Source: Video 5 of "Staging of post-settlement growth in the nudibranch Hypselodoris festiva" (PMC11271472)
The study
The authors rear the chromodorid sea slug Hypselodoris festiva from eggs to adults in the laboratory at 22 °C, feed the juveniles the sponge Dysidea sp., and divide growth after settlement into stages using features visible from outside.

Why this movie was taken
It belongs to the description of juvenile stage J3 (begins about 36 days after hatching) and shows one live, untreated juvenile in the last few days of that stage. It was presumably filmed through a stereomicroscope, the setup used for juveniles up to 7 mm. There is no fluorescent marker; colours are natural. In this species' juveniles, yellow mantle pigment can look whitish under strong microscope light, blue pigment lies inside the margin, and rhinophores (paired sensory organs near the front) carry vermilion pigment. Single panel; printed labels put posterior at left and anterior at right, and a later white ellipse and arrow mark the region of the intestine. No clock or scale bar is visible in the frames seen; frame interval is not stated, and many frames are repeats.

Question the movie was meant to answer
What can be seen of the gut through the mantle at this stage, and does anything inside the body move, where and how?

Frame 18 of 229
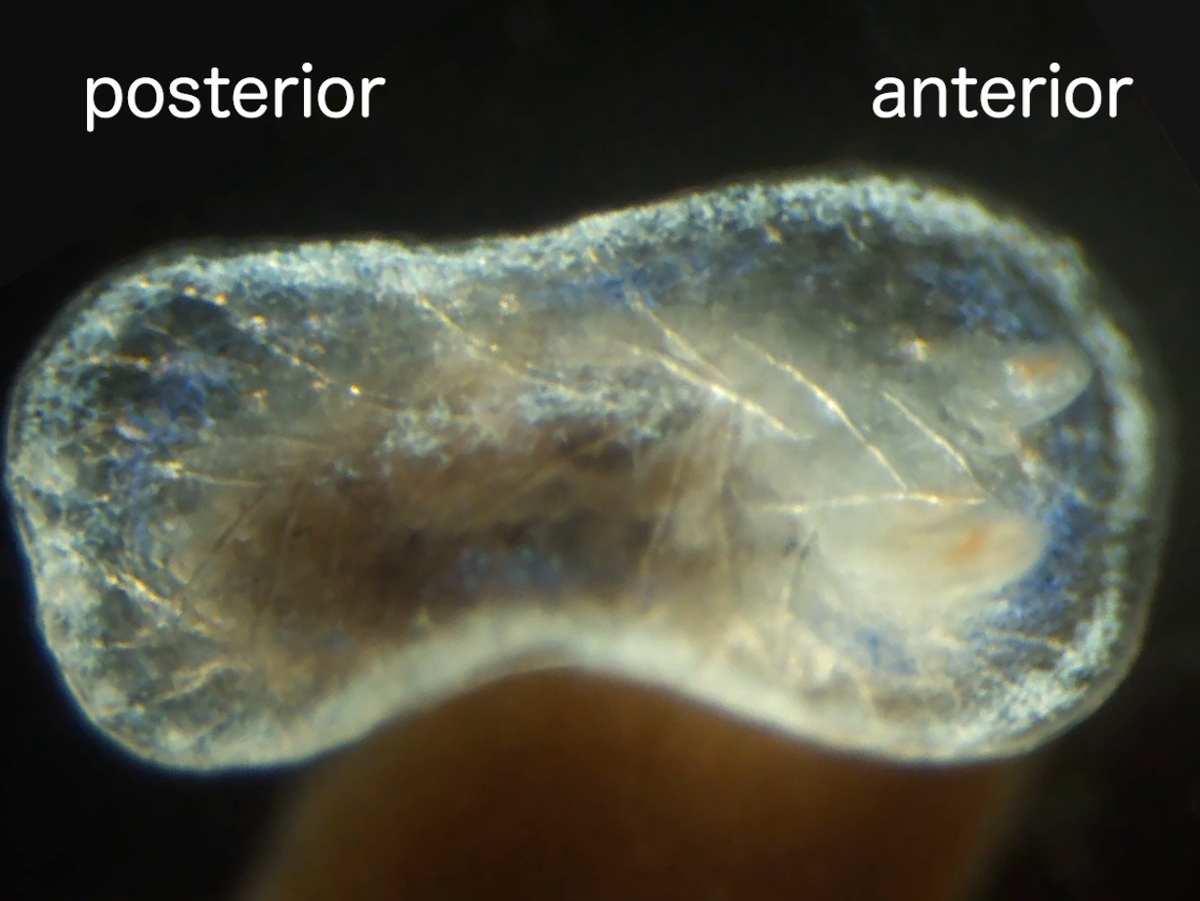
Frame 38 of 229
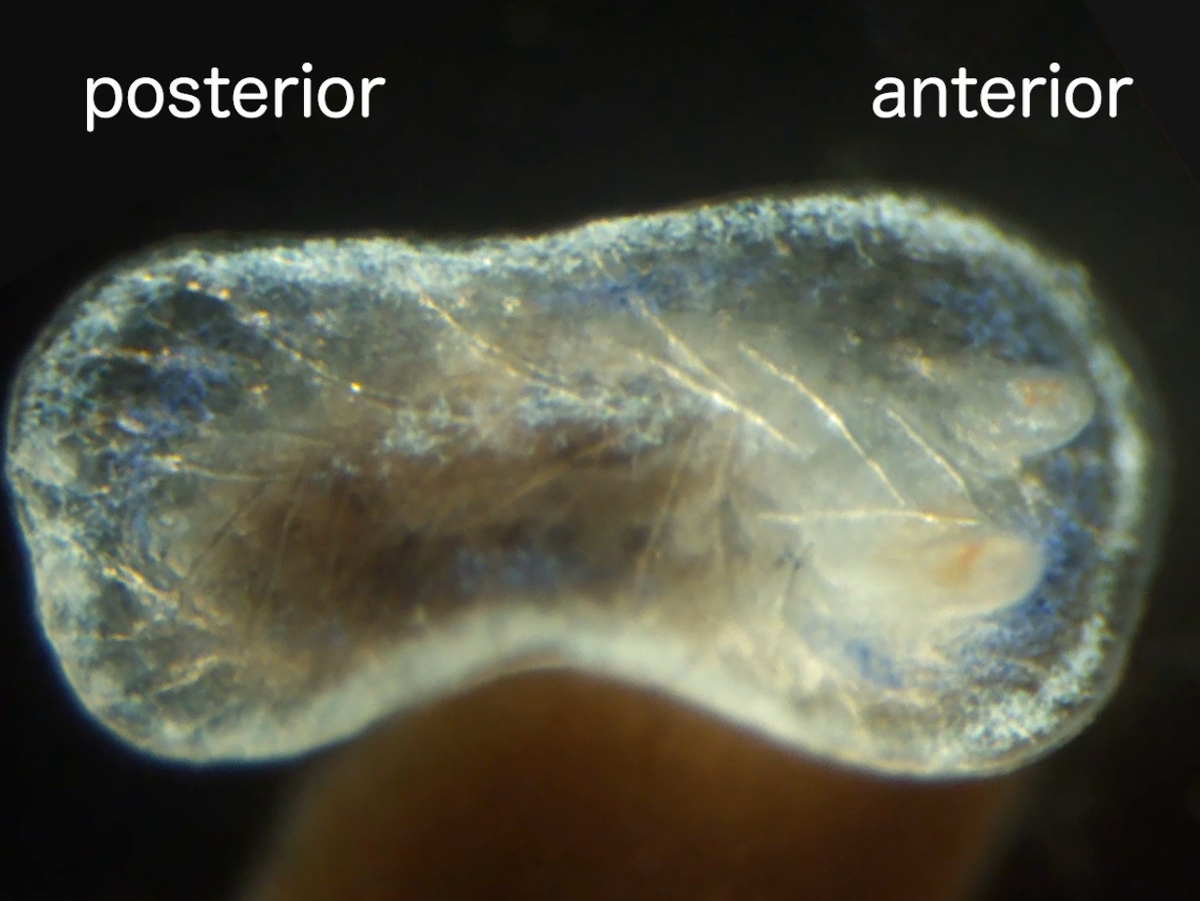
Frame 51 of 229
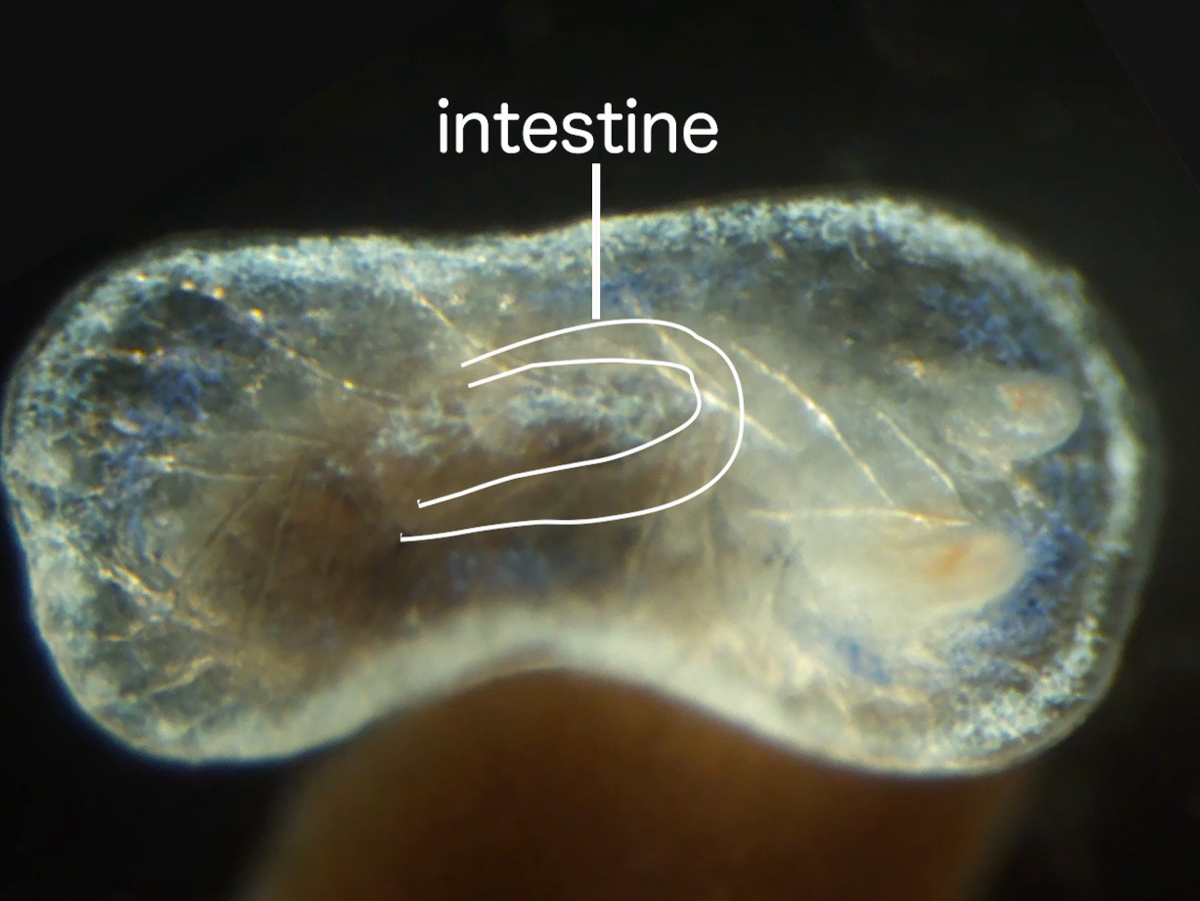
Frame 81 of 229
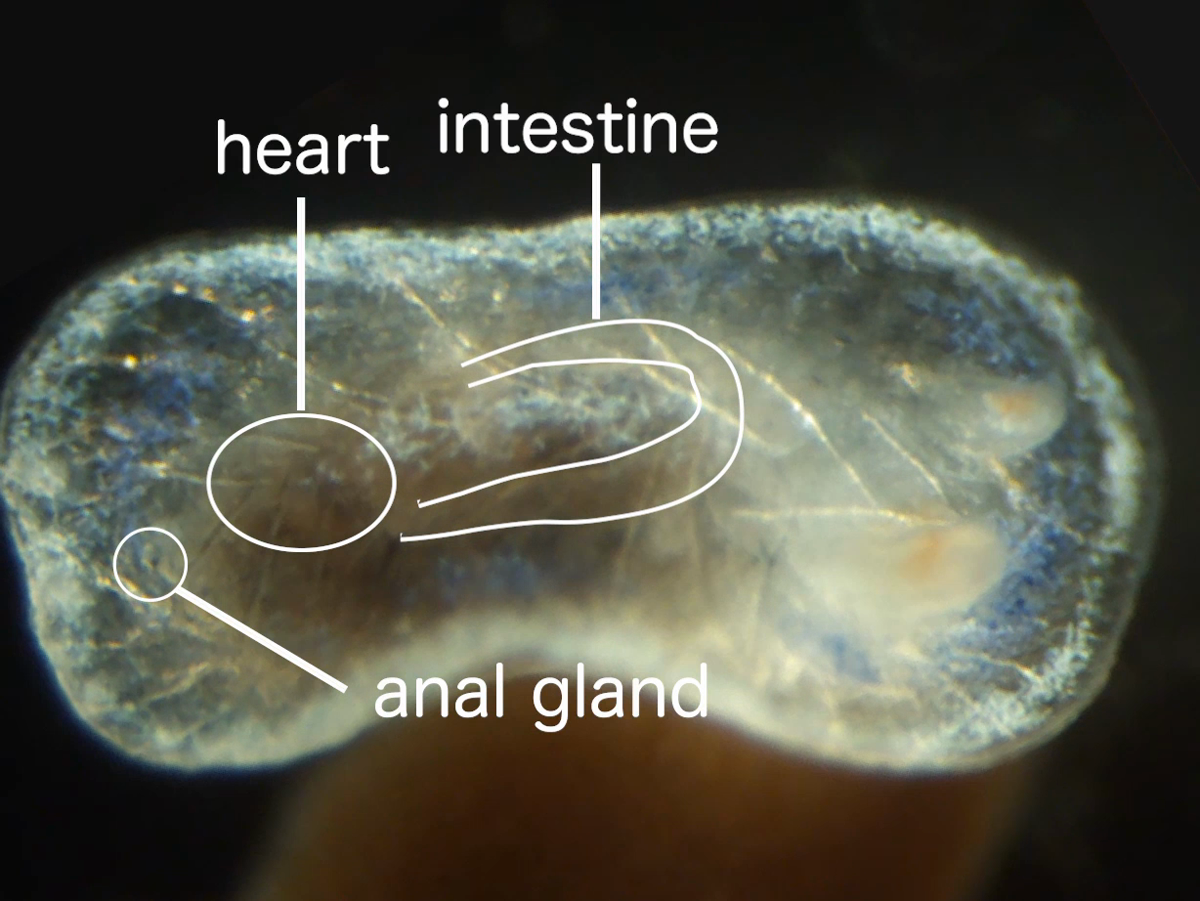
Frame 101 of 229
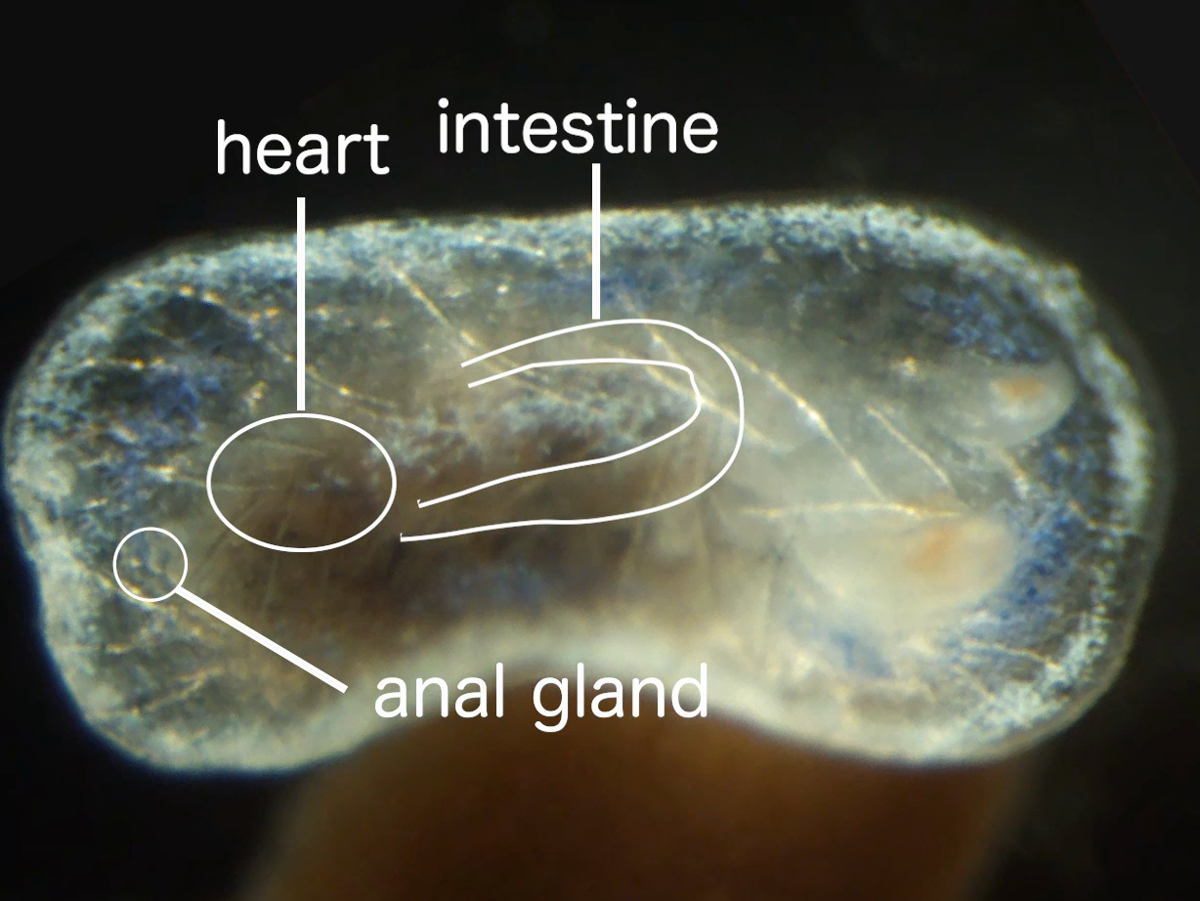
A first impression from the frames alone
The intestine squeezes twice at one fixed site without a visible travelling wave. Seen: a dent forms on the left side of the limb at about frames 8-28 and again at about 191-211, at nearly the same place. Each deepens and fades in place while the pigment above keeps its pattern. Established: peristalsis is a constriction that moves along the tube. Inference: this spot may be a sphincter-like ring, a pacemaker site or a standing mixing contraction. A wave that goes on beneath pigment or in a deeper plane is also possible. Two events do not prove a rhythm.

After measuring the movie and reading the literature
Slug's gut pinches twice at one spot
In one see-through young sea slug, the intestine was filmed denting inward twice at almost the same place just behind its front bend, and neither dent could be seen running back along the tube as a wave.

The authors show this late-J3 juvenile to document that its intestine moves, and call the motion peristalsis. The question here is whether the squeeze travels. The decisive tests could not be run: the wall ahead of the site lies in a pale bend where tracking failed, the movie has no clock, and no muscle stain exists. What follows concerns two events in one animal.

The dent is real. Removing repeats leaves 69 distinct images. With the mantle flecks held still, a dark notch opens on the upper edge of the midline limb (the animal's left in dorsal view) between frames 8 and 15 and again between 191 and 201, then fades more slowly and incompletely. Between the events, wherever the site is uncovered, it stays flat.

Body movement does not explain it. The second notch forms while the body is almost still, and faster movement at frames 108-128 makes no notch. The first event does coincide with flexing, so this argument rests mainly on one event.

In 2 of 2 events the darkest column stays put: within 1 px for six images, then within 4 px for seven. The two sites lie within about 10-15 px, about a third of the notch's length. While the notch was deep, the edge moved 7-11 px at the site but at most 1.7 px at x=500-560; synthetic dents at x=540 and 580 were recovered at 4-6 px, less well at x=500. A similar wave running back along the limb is therefore unlikely.

Several measurements pull the other way. Event 1 lengthens backwards by 14-20 px. A weak dark spot appears later at x=552-555. Rear columns shift by up to 4 px late in the events, mostly outward. Displacement lingers next to the bend. A wave going forward round the bend could be missed.

The best reading is a local, nearly stationary contraction of the gut wall over the part that can be seen (about 60%). Brown contents seemed to collect in the bend in only 1 of 2 events, and a closed ring was not shown. Sphincter, pacemaker and mixing contraction remain untested, as does flow direction.

The other four movies opened do not show this limb. The paper's arrow points close to the site, but I found no report of its position. Live gut contractions that move food to and fro are known in juvenile Berghia. What is left as new is small: the measured position of two dents, and the caution that no travelling wave can be seen in the movie offered as peristalsis. Longer, timed filming at this stage would test it.

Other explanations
(a) An ordinary travelling wave of which only part is visible: about 25%. For: the bend is low contrast, displacement lingers at x=620-640, event 1 lengthens backwards, weak late dark spot at x=552-555. Against: no inward edge displacement comparable to the notch at x=560 or less.
(b) Another organ pushing from outside, such as a digestive gland lobe: about 10%. Dark tissue does fill the notch. Untested; no usable heartbeat signal was found.
(c) Body movement or parallax: about 3%. Against: event 2 starts while rhinophores and flecks move under 1 px per image (195-198), and movement of 3-7 px per image at 108-128 gives no notch. For: event 1 coincides with flexing.
(d) Registration, overlay, compression or repeated-frame artefact: about 2%. The notch shows in unregistered frames, and repeats were removed.

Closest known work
Nearest opened: PMC9016961, Berghia stephanieae: live juvenile nudibranchs whose gut and digestive gland contract and move food in and out of diverticula. Same kind of in vivo gut motility; differs in species and in organ (gland, not intestine). Left as new: only the measured position of two intestinal dents in one Hypselodoris juvenile.
PMC11271472 (source, passages read): reports peristalsis, not a fixed site.
PMC5319669, chick embryo gut (opened): constrictions followed by kymograph travel in both directions from nucleation sites; a vertebrate contrast.
PMC11903454 (not opened; search abstract): chick caecum wave origins become confined to specific sites.
PMC6568239 (not opened; search abstract): contraction types and motility differ between regions of wrasse gut.
No paper on contraction sites in a dorid intestine appeared in eight searches of open PMC titles and abstracts; this is weak evidence of absence.

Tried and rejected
Darkness-based synthetic dents proved insensitive, even at the site, so darkness alone was not used to exclude travel; displacement with its own synthetic dents was used instead. Heart-region frame differences gave no usable clock. The frame-to-frame flow kymograph was dominated by body motion and label changes. A full ring constriction and displaced contents were considered and left unproven. Chained registration across frames 51 and 105 was poor (match 0.24 and 0.37), so the two sites were compared by direct matching.

